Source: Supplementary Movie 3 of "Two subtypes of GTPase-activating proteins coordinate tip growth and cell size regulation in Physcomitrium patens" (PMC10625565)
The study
The authors examine how ROP GTPases and their regulators are organised at the membrane of tip-growing protonemal cells of the moss Physcomitrium patens, using fluorescent tags on endogenous proteins, mutants, overexpression and biochemistry.

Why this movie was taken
It is part of the basic description of where two ROP regulators sit in a growing tip cell (caulonema). Left plot: PpRopGAP1-mNG (mNeonGreen tag), a GTPase-activating protein that inactivates ROPs. Right plot: PpRopGEF4-mCherry, an exchange factor that activates ROPs. These are 3D surface intensity plots, not direct images: the floor is the image plane (62.2 by 34.7 microns) and height is fluorescence intensity (axis 24 to 487 left, 6 to 531 right). The green and magenta arrows point to the signal at the growing apex. Source images were taken every 2 min; the printed clock runs from 0 to 50 min. The other peaks are not identified in the paper.

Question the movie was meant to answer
How is each protein's signal distributed around the cell tip, and what does it do over time at the apex?

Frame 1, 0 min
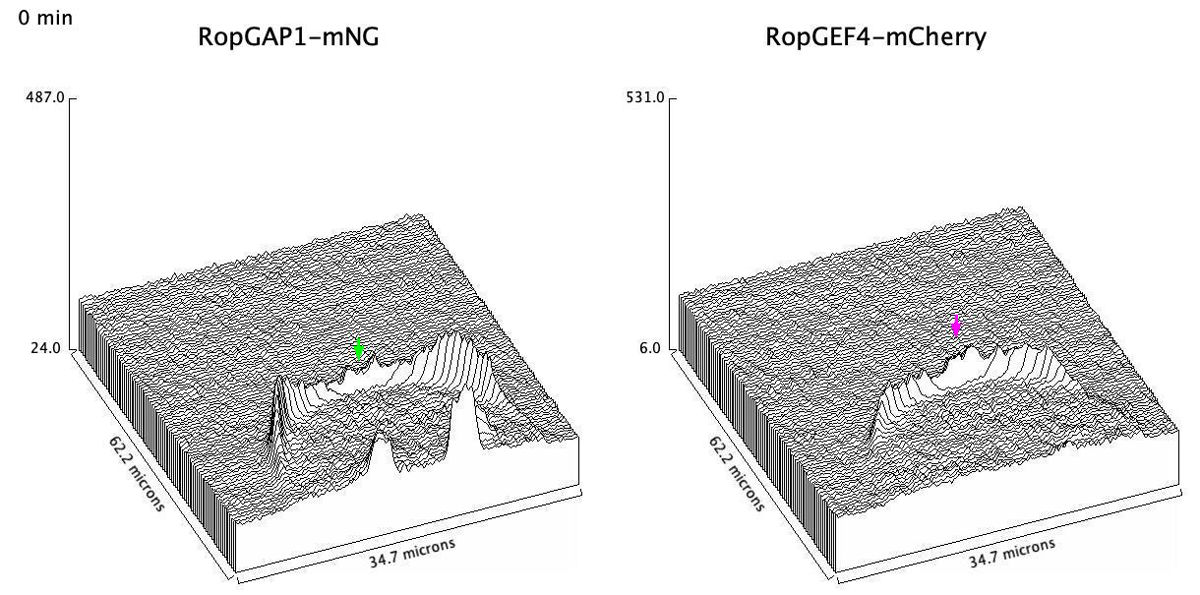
A caulonemal tip cell of *Physcomitrium* grows by adding membrane and wall at one dome-shaped end, and ROP GTPases in the plasma membrane mark where. RopGEFs load ROP with GTP, switching it on, while RopGAPs speed up GTP hydrolysis, switching it off. In tip-growing cells generally, a stable active patch is thought to need activation concentrated at the apex and inactivation that limits its spread or strength. Where the GAP sits therefore matters: on the flanks it could fence the patch in, whereas at the apex it could also speed ROP cycling within it.

At the start, both proteins line the membrane of the dome, with little signal in the cytoplasm behind. RopGEF4 forms a cap reaching about 11 µm back from the apex on each side, matching the small apical dome known for this protein at endogenous level (PMC6473103). RopGAP1 reaches about 16 µm and is roughly a fifth lower at the arrowed apex than on its shoulders. The shoulders are about equal; the oblique plot makes one look taller. RopGAP1's two rear peaks are rounded bodies in direct images of this cell, the taller with a faint RopGEF4-channel counterpart, so probably autofluorescent chloroplasts. Heights report local abundance, not ROP activity, and cannot be compared between tags.

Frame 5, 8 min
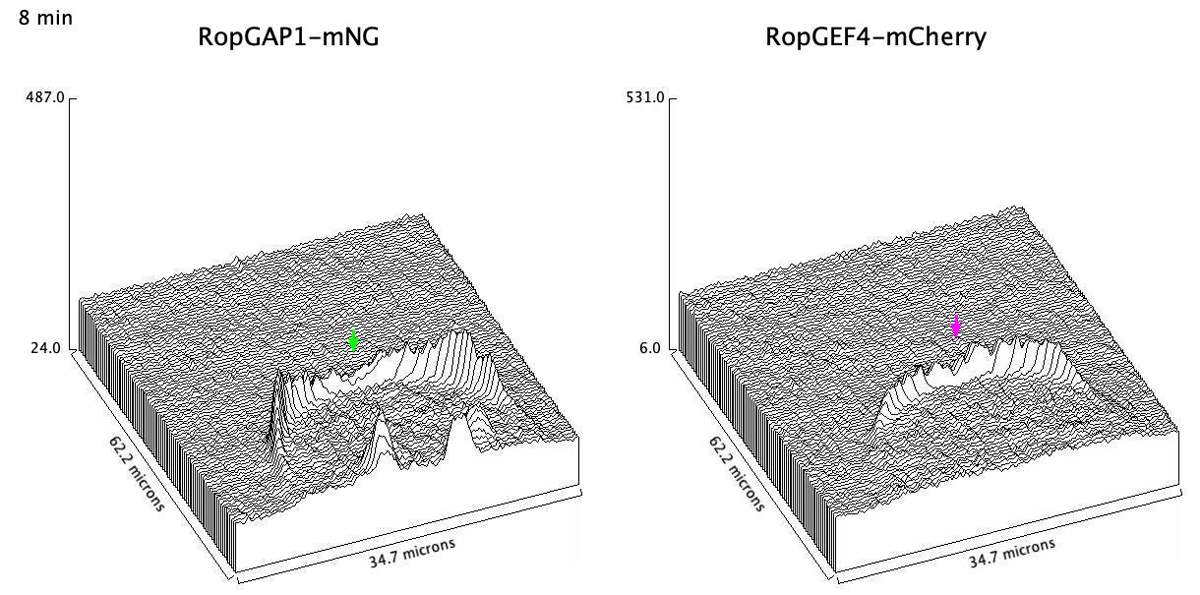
The tip cell holds both regulators on its apical membrane for 8 minutes while the dome moves forward by about 1 µm, so the cap is maintained rather than a chance snapshot. If new membrane is being inserted, as tip growth requires, and the proteins exchange with the cytoplasm, which is likely, a steady cap implies continual recruitment. RopGAP1 stays lower at the arrowed apex than on its two equal shoulders, which strengthens the case for flank enrichment. The apex is not empty of it, though, and small crests there come and go. RopGEF4 spans the dome with a shallow notch near its arrow at 4 to 8 min, too small to call loss from the apex. RopGEF4 also begins to lean toward the flank on the side of the tall rear peak. RopGAP1 does not lean with it, so a tilted focal plane is a poor explanation.

Behind the cap, the tall RopGAP1-channel peak drops between 4 and 6 min because its probable chloroplast slips back across the field edge, independently of the membrane pool.

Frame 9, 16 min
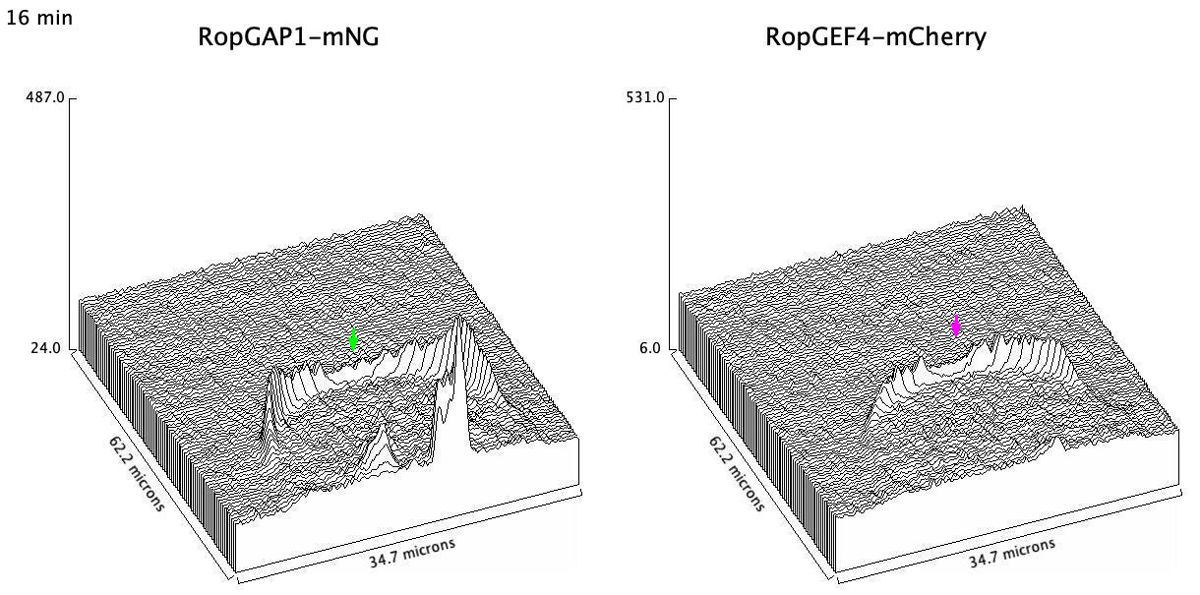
The tip cell shifts RopGEF4 sideways while keeping both regulators on its dome. By 16 min RopGEF4 is nearly one and a half times as strong on the flank beside the tall rear peak as on the opposite flank, and both ends of its cap have slid about 2 µm in that direction. The activation machinery is therefore off centre although the dome still advances straight, by about 1.6 µm since 8 min. Recruitment appears to balance loss into the cytoplasm and dilution by any new membrane. RopGAP1's shoulders remain equal, with its apex about a third lower, which makes the flank bias more convincing. RopGEF4's dip near the arrow deepens at 12 and 16 min but is shallower at 14 min, so it is flicker rather than a lasting clearing.

Behind the cap, the tall RopGAP1-channel peak rises sharply between 8 and 10 min as its rounded body moves into the field, and it partly hides the near shoulder. A small RopGEF4-channel bump marks the same place. Signal in both channels fits an autofluorescent chloroplast, not new GAP recruitment.

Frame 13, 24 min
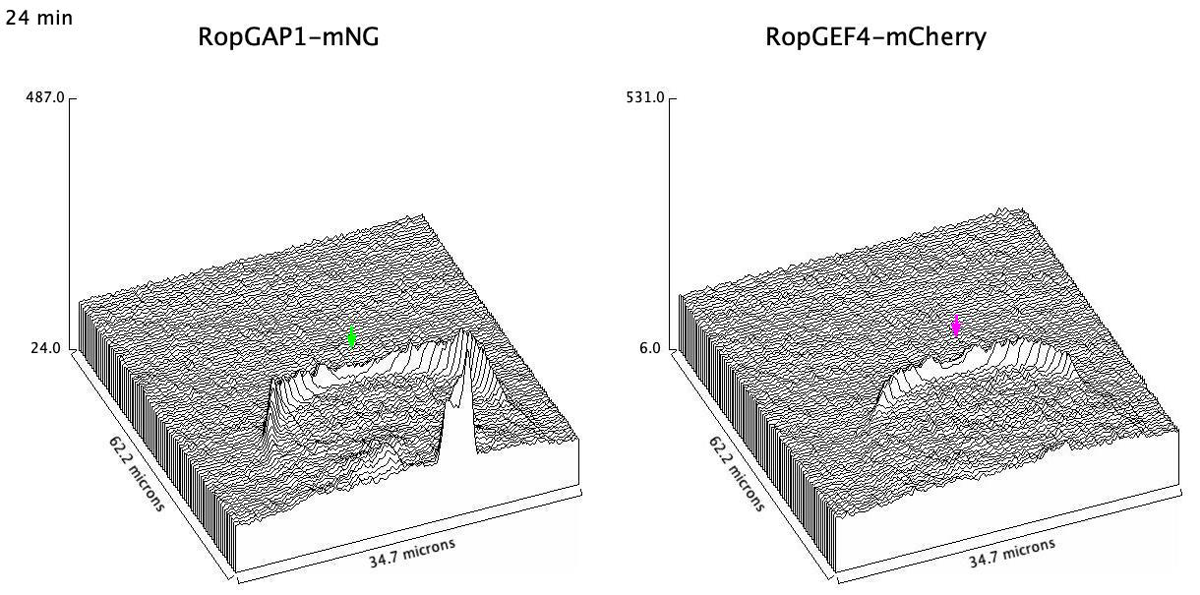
The tip cell keeps RopGEF4 biased toward the flank beside the tall rear peak through 24 minutes, so this lean lasts more than ten minutes and is not flicker. RopGAP1's outer limits have now slid the same way by about 2 µm, although its shoulders remain equal in strength. The inactivator may therefore be adjusting to a displaced activator, but this could be coincidence. The dome has advanced about 1.3 µm more since 16 min. RopGAP1 stays low around the arrowed apex. RopGEF4 partly refills its apical notch at 18 to 20 min and shows it again by 24 min, with no lasting clearing.

Both caps drop in a single step between 20 and 22 min, RopGAP1 by about a quarter and RopGEF4 by nearly a fifth. Cytoplasmic signal and even the background outside the cell drop at the same moment, so this reflects an imaging change, not weaker recruitment or gradual bleaching.

Behind the cap, the smaller RopGAP1-channel peak flattens at 24 min, probably because that organelle leaves focus, while the tall one persists.

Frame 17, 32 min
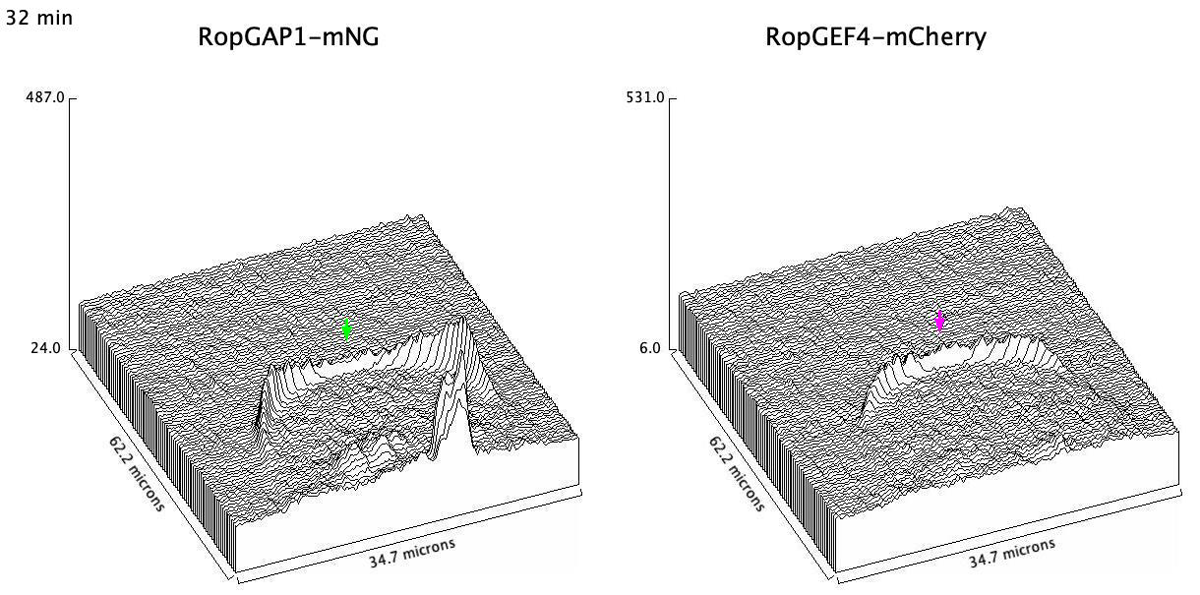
The tip cell is moving RopGEF4 back across the dome as the dome advances. The lean toward the flank beside the tall rear peak fades after 24 min, and by 30 to 32 min the two flanks carry about equal RopGEF4. RopGAP1's limits still lie displaced toward that flank, so the activator has moved first and the inactivator has not yet followed. Both caps have moved forward about 2 µm since 24 min, and neither leaves a visible trail of signal. The regulators are therefore probably released or diluted from older membrane as they are recruited to new apical membrane.

RopGAP1's apical low is pronounced at 28 to 30 min, at little more than half the level of the shoulders, so the flank bias outlasts the flicker. RopGEF4 dips at its apex over the same minutes and partly refills by 32 min. Neither cap declines further.

Behind the cap, the probable chloroplast under the tall RopGAP1-channel peak comes fully into the field by 30 to 32 min, exposing the peak's rear slope, and low mounds nearby reappear.

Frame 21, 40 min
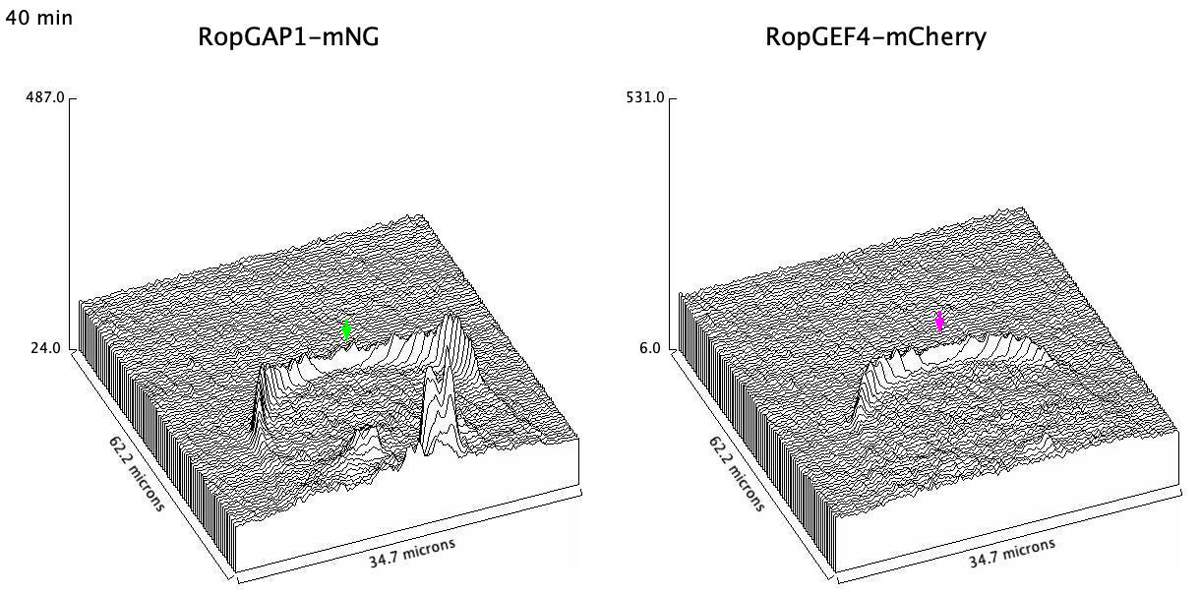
The tip cell now leans its activator toward the other side: by 40 min RopGEF4 is about one and a half times as strong on the flank opposite the tall rear peak, and that flank of its cap stands clearly taller and reaches farther back. The polarity machinery has swung across the dome without splitting or leaving the membrane. RopGAP1's limits have returned to an even spread on both sides, following RopGEF4's shift with a delay of several minutes. The GAP might be tracking the site of ROP activity, although a single swing cannot prove it. The dome advances about 1.3 µm more without turning and leaves no obvious trail.

RopGAP1 still covers the apex at a lower level than either shoulder, and the flank that RopGEF4 now favours often forms a sharp crest from 36 min. RopGEF4's shallow apical dip keeps fluctuating.

The tall RopGAP1-channel peak has split into two crests and shifted slightly tipward. A faint RopGEF4-channel bump lies at the same place, again fitting a chloroplast.

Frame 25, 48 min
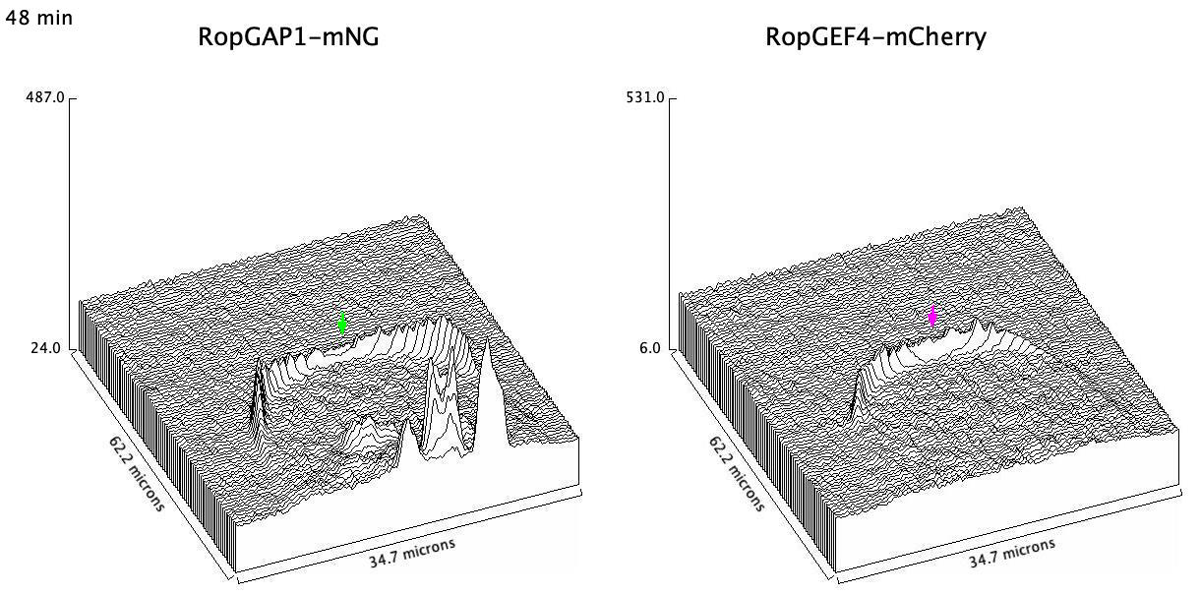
The tip cell strengthens RopGEF4's new lean: by 48 min the flank opposite the tall rear peak carries about twice as much as the other, and the cap reaches about 14 µm back on that side against 7 to 8 µm on the other. The lean has built up for more than ten minutes, so it is a real displacement of the activator. RopGEF4's small crest beside its apical dip at 48 min is separate and may be flicker. RopGAP1's shoulders stay nearly equal while its limits slide modestly the same way. RopGAP1 remains lowest around the apex, and a small crest there at 46 min is gone by 48 min.

The dome has advanced another 1.7 µm. Since 30 min it has moved about 3.3 µm while the large chloroplast-like body behind advanced only 1.2 µm, so the tip is pulling away from its contents, which supports growth rather than drift of the whole cell.

A new RopGAP1-channel peak appears at the field's rear edge by 46 min and is tall by 48 min, as another rounded, probably chloroplast-containing region enters view.

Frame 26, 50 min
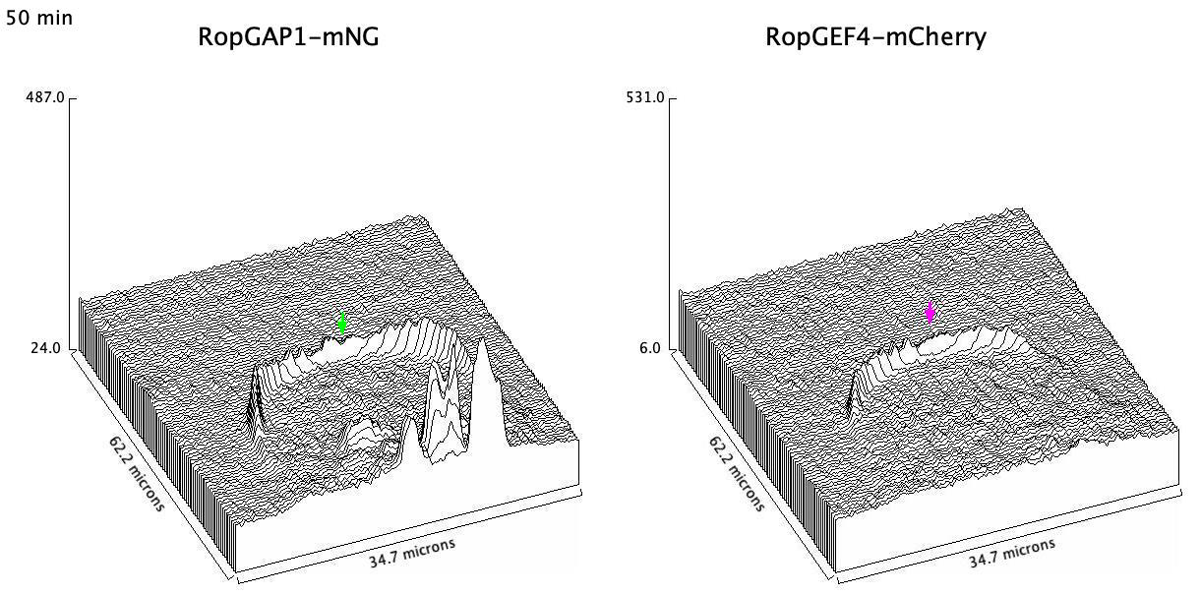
The tip cell ends the sequence with both regulators still recruited to its apical dome and RopGEF4 still favouring the flank opposite the tall rear peaks. RopGEF4's small crest beside the apex at 48 min has subsided by 50 min, so that detail was flicker, whereas the lean is not. RopGAP1 forms a crest around the arrowed apex and nearly fills its low stretch, bringing the apex to about nine tenths of the shoulders. RopGEF4's apex is well filled as well.

Over the 50 minutes the dome has advanced about 9 µm, or 0.18 µm per minute. The GAP overlaps the GEF, extends farther back along the flanks and is usually lower at the apex. That arrangement could limit the spread of active ROP from the flanks while also speeding ROP cycling at the apex, though abundance alone cannot show either activity.

The rear RopGAP1-channel peaks are probably chloroplasts. The large one lies about 28 µm behind the apex, as expected in caulonemata, where chloroplasts are excluded from the first 9 to 15 µm (PMC3476433).

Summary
A moss tip cell keeps growth at one end by maintaining an active ROP patch in the apical membrane. RopGEF4 switches ROPs on and RopGAP1 switches them off. From 0 to 50 min both regulators stay on the dome together while it advances about 9 µm, at a steady 0.18 µm per minute. The dome draws away from the bodies behind it (30 to 50 min), so this is growth and not just drift. Neither cap leaves an obvious trail, so recruitment to the new apex is probably matched by loss from older membrane. The main slow change is sideways: RopGEF4 is centred at 0 min, leans toward the flank beside the tall rear peak (16 min), evens out (30 to 32 min) and leans to the opposite flank (40 to 50 min). RopGAP1's limits follow more weakly and several minutes later. The single-step drop at 20 to 22 min is an imaging change, because background drops too. The rear RopGAP1-channel peaks are probably chloroplasts; the largest jumps come from bodies crossing the field edge (4 to 10 and 46 to 48 min).

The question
RopGAP1 covers the apex but is usually lower there than on its two shoulders, which are about equal once the oblique view is allowed for. It reaches about 16 µm back along the membrane on each side, RopGEF4 about 11 µm. At the apex both persist and fluctuate. RopGAP1's low is pronounced at 28 to 30 min and nearly fills at 50 min. RopGEF4's shallow dip deepens (12, 16 and 28 min) and refills (18 to 20, 32 and 50 min). The two apical levels tend to fall and rise together, though focus may contribute. I saw no lasting clearing and no clear rhythm at the apex, and sampling every 2 min could miss fast cycles. One cell cannot establish generality, and intensity does not report ROP activity.

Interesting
First, RopGEF4 swings from one flank to the other while the cell grows straight, and RopGAP1's distribution follows roughly 8 min later. The GAP might be recruited where ROP has been active, giving delayed negative feedback that pushes the activator aside. I am confident of the swing, moderately sure of the delay because there is only one swing, and unsure of the cause. Many cells imaged for longer with an active-ROP sensor, and RopGEF4 imaged in cells lacking RopGAPs, would test it.

Second, RopGAP1 reaches about 5 µm farther back along each flank than RopGEF4, as a fence around active ROP would. Confidence is high for this cell, since each cap was judged against its own peak, but low for the function. An active-ROP sensor, with and without RopGAPs, would help.

Third, the apical low in either regulator could mean that fresh exocytic membrane dilutes them where growth is fastest. I am moderately sure of the lows and unsure of the cause. Faster imaging with a uniform membrane marker and an exocyst marker would test it, as would blocking secretion.

